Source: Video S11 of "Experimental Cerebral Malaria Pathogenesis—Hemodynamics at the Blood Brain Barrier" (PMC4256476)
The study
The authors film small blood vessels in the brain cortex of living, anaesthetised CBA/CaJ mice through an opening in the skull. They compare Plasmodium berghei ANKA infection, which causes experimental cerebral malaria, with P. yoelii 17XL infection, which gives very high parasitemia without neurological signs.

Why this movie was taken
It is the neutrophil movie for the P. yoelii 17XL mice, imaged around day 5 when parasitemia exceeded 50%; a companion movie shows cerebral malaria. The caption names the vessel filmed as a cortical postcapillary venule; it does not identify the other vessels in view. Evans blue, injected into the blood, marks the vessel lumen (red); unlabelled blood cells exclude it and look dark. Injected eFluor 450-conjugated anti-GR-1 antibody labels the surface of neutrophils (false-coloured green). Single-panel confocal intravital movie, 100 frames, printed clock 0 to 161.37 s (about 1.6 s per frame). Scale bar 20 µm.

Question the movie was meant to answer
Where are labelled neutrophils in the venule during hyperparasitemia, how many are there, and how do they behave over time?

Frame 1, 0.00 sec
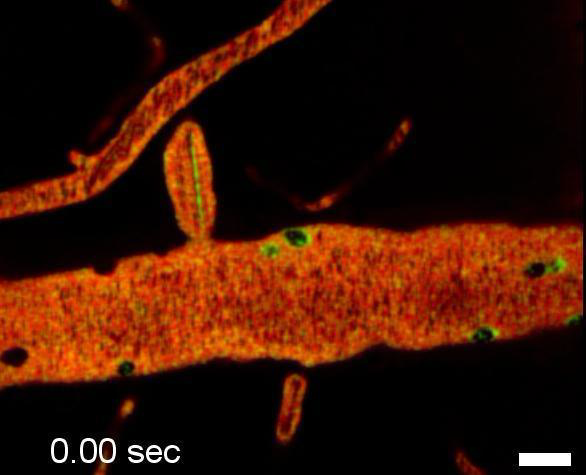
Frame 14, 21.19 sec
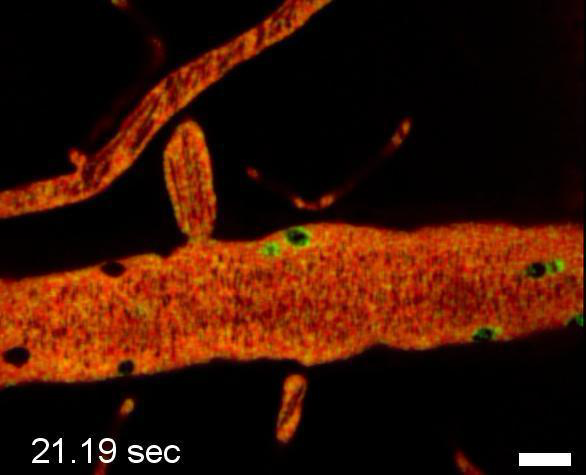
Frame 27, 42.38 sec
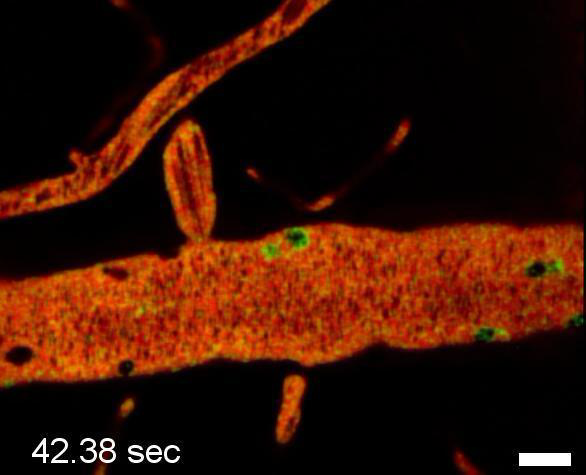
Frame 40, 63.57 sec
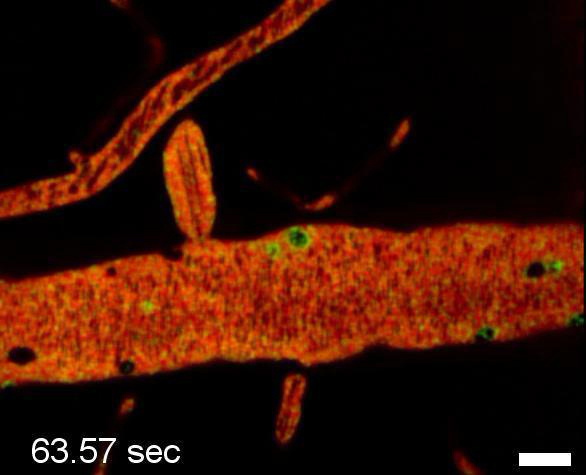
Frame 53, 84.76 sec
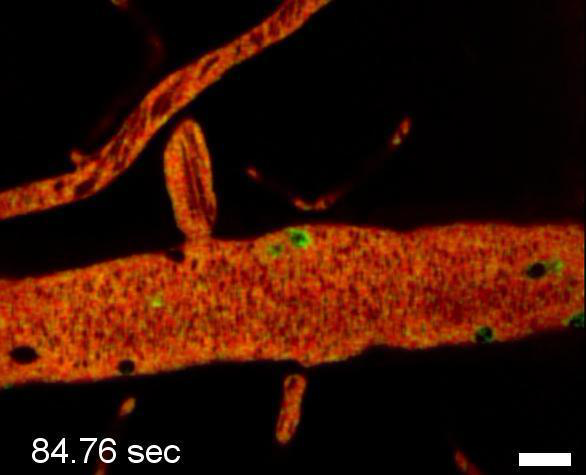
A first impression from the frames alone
Red-cell texture becomes coarser in several vessels at once, possibly a slow network-wide fall in flow speed. Seen: early frames show fine mottling in the venule, mostly short steep streaks in the narrower vessel and fine lines in the side branch. Later frames, especially after about frame 51 and clearly from frame 71, more often show longer axis-parallel bands in the narrower vessel, broader separated streaks in the branch, and resolvable dark ovals along the venule margins. The trend is noisy, and some early frames (e.g. 12) already show long streaks. Established: streak length and angle in a raster scan depend on cell velocity relative to the scan. Inference: similar changes in three vessels fit a shared speed change, from systemic pressure, anaesthesia or venous outflow. The notes treated the ovals mainly as a possible depth effect, but a depth shift alone does not readily explain all three. Venous slowing without neurological signs would be a useful comparison with cerebral malaria.

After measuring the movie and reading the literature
Blood slows in two small brain vessels
In one recording from one malaria-infected mouse, the smeared shadows of red cells suggest that blood in two side branches of a brain vein slowed by roughly 40 percent in under three minutes, while the main vein showed no sign of slowing and its coarser edges are probably a focus drift.

What counts against the claim comes first. The venule core shows no change in texture, and a simulation run to check this says a halving of speed should have been visible. The narrow vessel is inconsistent: one of three segments falls in raw slope, one has no trend, one rises. None of five other movies shows several vessels slowing together. A network-wide fall is therefore not supported.

What remains is narrower. Red cells move while the beam crosses them, so their shadows are sheared according to their speed. I measured how far the pattern shifts between neighbouring scan columns. In the branch above the venule it falls steadily from 3.56 to 1.87 pixels per column, a late/early ratio of 0.56 [0.50-0.61], absent after shuffling frames. A branch below the venule, not listed by the first reader, falls to 0.55 [0.45-0.67]. Other background treatments give 0.55-0.65. A shear model gives smaller falls, 31% and 39%. So 2 of 4 measurable vessels slow, in one movie of one mouse.

Focus also drifts: small vessels appear up to 12% narrower with softer edges, deep capillaries dim and the venule widens about 5%. If flow is parabolic in a round vessel, drift can lower mid-line speed by about 3% in the upper branch and 17% in the lower one. The upper branch outline barely moves. Drift alone is thus a poor account of the upper branch, a weaker case for the lower one, and may suffice for the narrow vessel's middle segment. The venule margins coarsen only within about 20 pixels of the wall, which a plane moving towards the equator would produce; I assign that to focus.

The first reader's streak description holds for the narrow vessel, but in the upper branch streaks become shorter and more tilted, and the change starts at once rather than at frame 51 or 71.

The paper uses this movie for neutrophils: Fig 2 shows its first frame, and Fig 3A and Table S4 report density. It measures perfused diameter, not speed, so nothing is contradicted. The nearest work opened, PMC6610068, establishes how scan speed distorts red cells; only this instance is new.

The cause is untested. Infection, anaesthesia, surgery and local vessel changes cannot be separated without line scans, z-stacks, blood pressure and more mice. This is a modest, local observation, not evidence about malaria.

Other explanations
1. Focus drift alone, 30%. For: narrow vessel width 28.5 to 26.1 and 24.8 to 21.9 px, lower branch 19.5 to 17.8 px, edge slopes down about 13-17%, venule widening about 5%, deep capillaries dimmer by 15-39%, adherent leukocyte profiles smaller, venule core unchanged. Against: too small under the chord-squared bound, most clearly in the upper branch. It does suffice for the venule margins (about 75% for that part; a plane nearing the equator brings slow near-wall cells into view, inference), and may suffice for the narrow middle segment (24% fall against a bound of 16-22%).
2. Network-wide fall in driving pressure, 15% (a subset of the 60% for real branch slowing). For: both branches together. Against: venule core, narrow vessel, 0 of 5 other movies.
3. Local narrowing or compression feeding the branches (another subset of the 60%), untested. For: smaller vessels look 6-12% narrower. Against: softer edges fit defocus better.
4. Denser or clumped cells rather than slower ones, under 10%. For: contrast and dark fraction rise. Against: the shift between columns tracks motion, though the estimator does depend partly on texture size.
5. Noise, bleaching or repeated frames, under 3%: permutation p values; smallest frame difference 6.3; red mean falls 6%, which cannot rotate streaks.

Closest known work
Nearest opened: PMC6610068 (passages): theory plus mouse-brain validation that apparent red-cell size and speed depend on scan speed and direction. Same principle; it uses dedicated line scans, no malaria, no slowing over time in the passages read.
PMC3486917 (opened): same group; cells as ovals or streaks 'of velocity-dependent diameter and length'; PyXL mice moribund by day 5; some vessels occluded. No slowing within a recording in the passages read.
PMC3118350 (opened): P. berghei; calculated venular resistance, cites reduced pial flow; other parasite, day timescale.
PMC4222339 (opened): venous efflux model; no minute-scale flow.
PMC3688552 (not opened): arteriolar reactivity in ECM.
Searches on P. yoelii perfusion and on flow decline under anaesthesia found no matching result.
Left as new: only that two branches in one published P. yoelii movie appear to slow within minutes.

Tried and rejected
- My earlier reading that the venule core was too fast to be informative: simulation says a halving should show, so the core now counts against a network-wide fall.
- Frame-to-frame covariation: near zero for all pairs (largest rho 0.20, p 0.05); single-frame estimates are noisy.
- First narrow-vessel ROI overlapped the wall; redone on the midline.
- Raw slope in the right narrow segment rises; a shear model reads slowing, but the model fit is imperfect (RMSE 0.062) and this is weak evidence.
- Left narrow segment: no trend.
- Green channel at lags 2-3: no agreement.
- Spatial background subtraction gives a smaller fall in the upper branch, 0.65.
- 'D top' and some leukocyte area outputs of a check are threshold-limited; 'D top' is not used.
- S7 and S15 have the fast axis horizontal and were transposed; S7 and the S9 branch gave no usable slope.

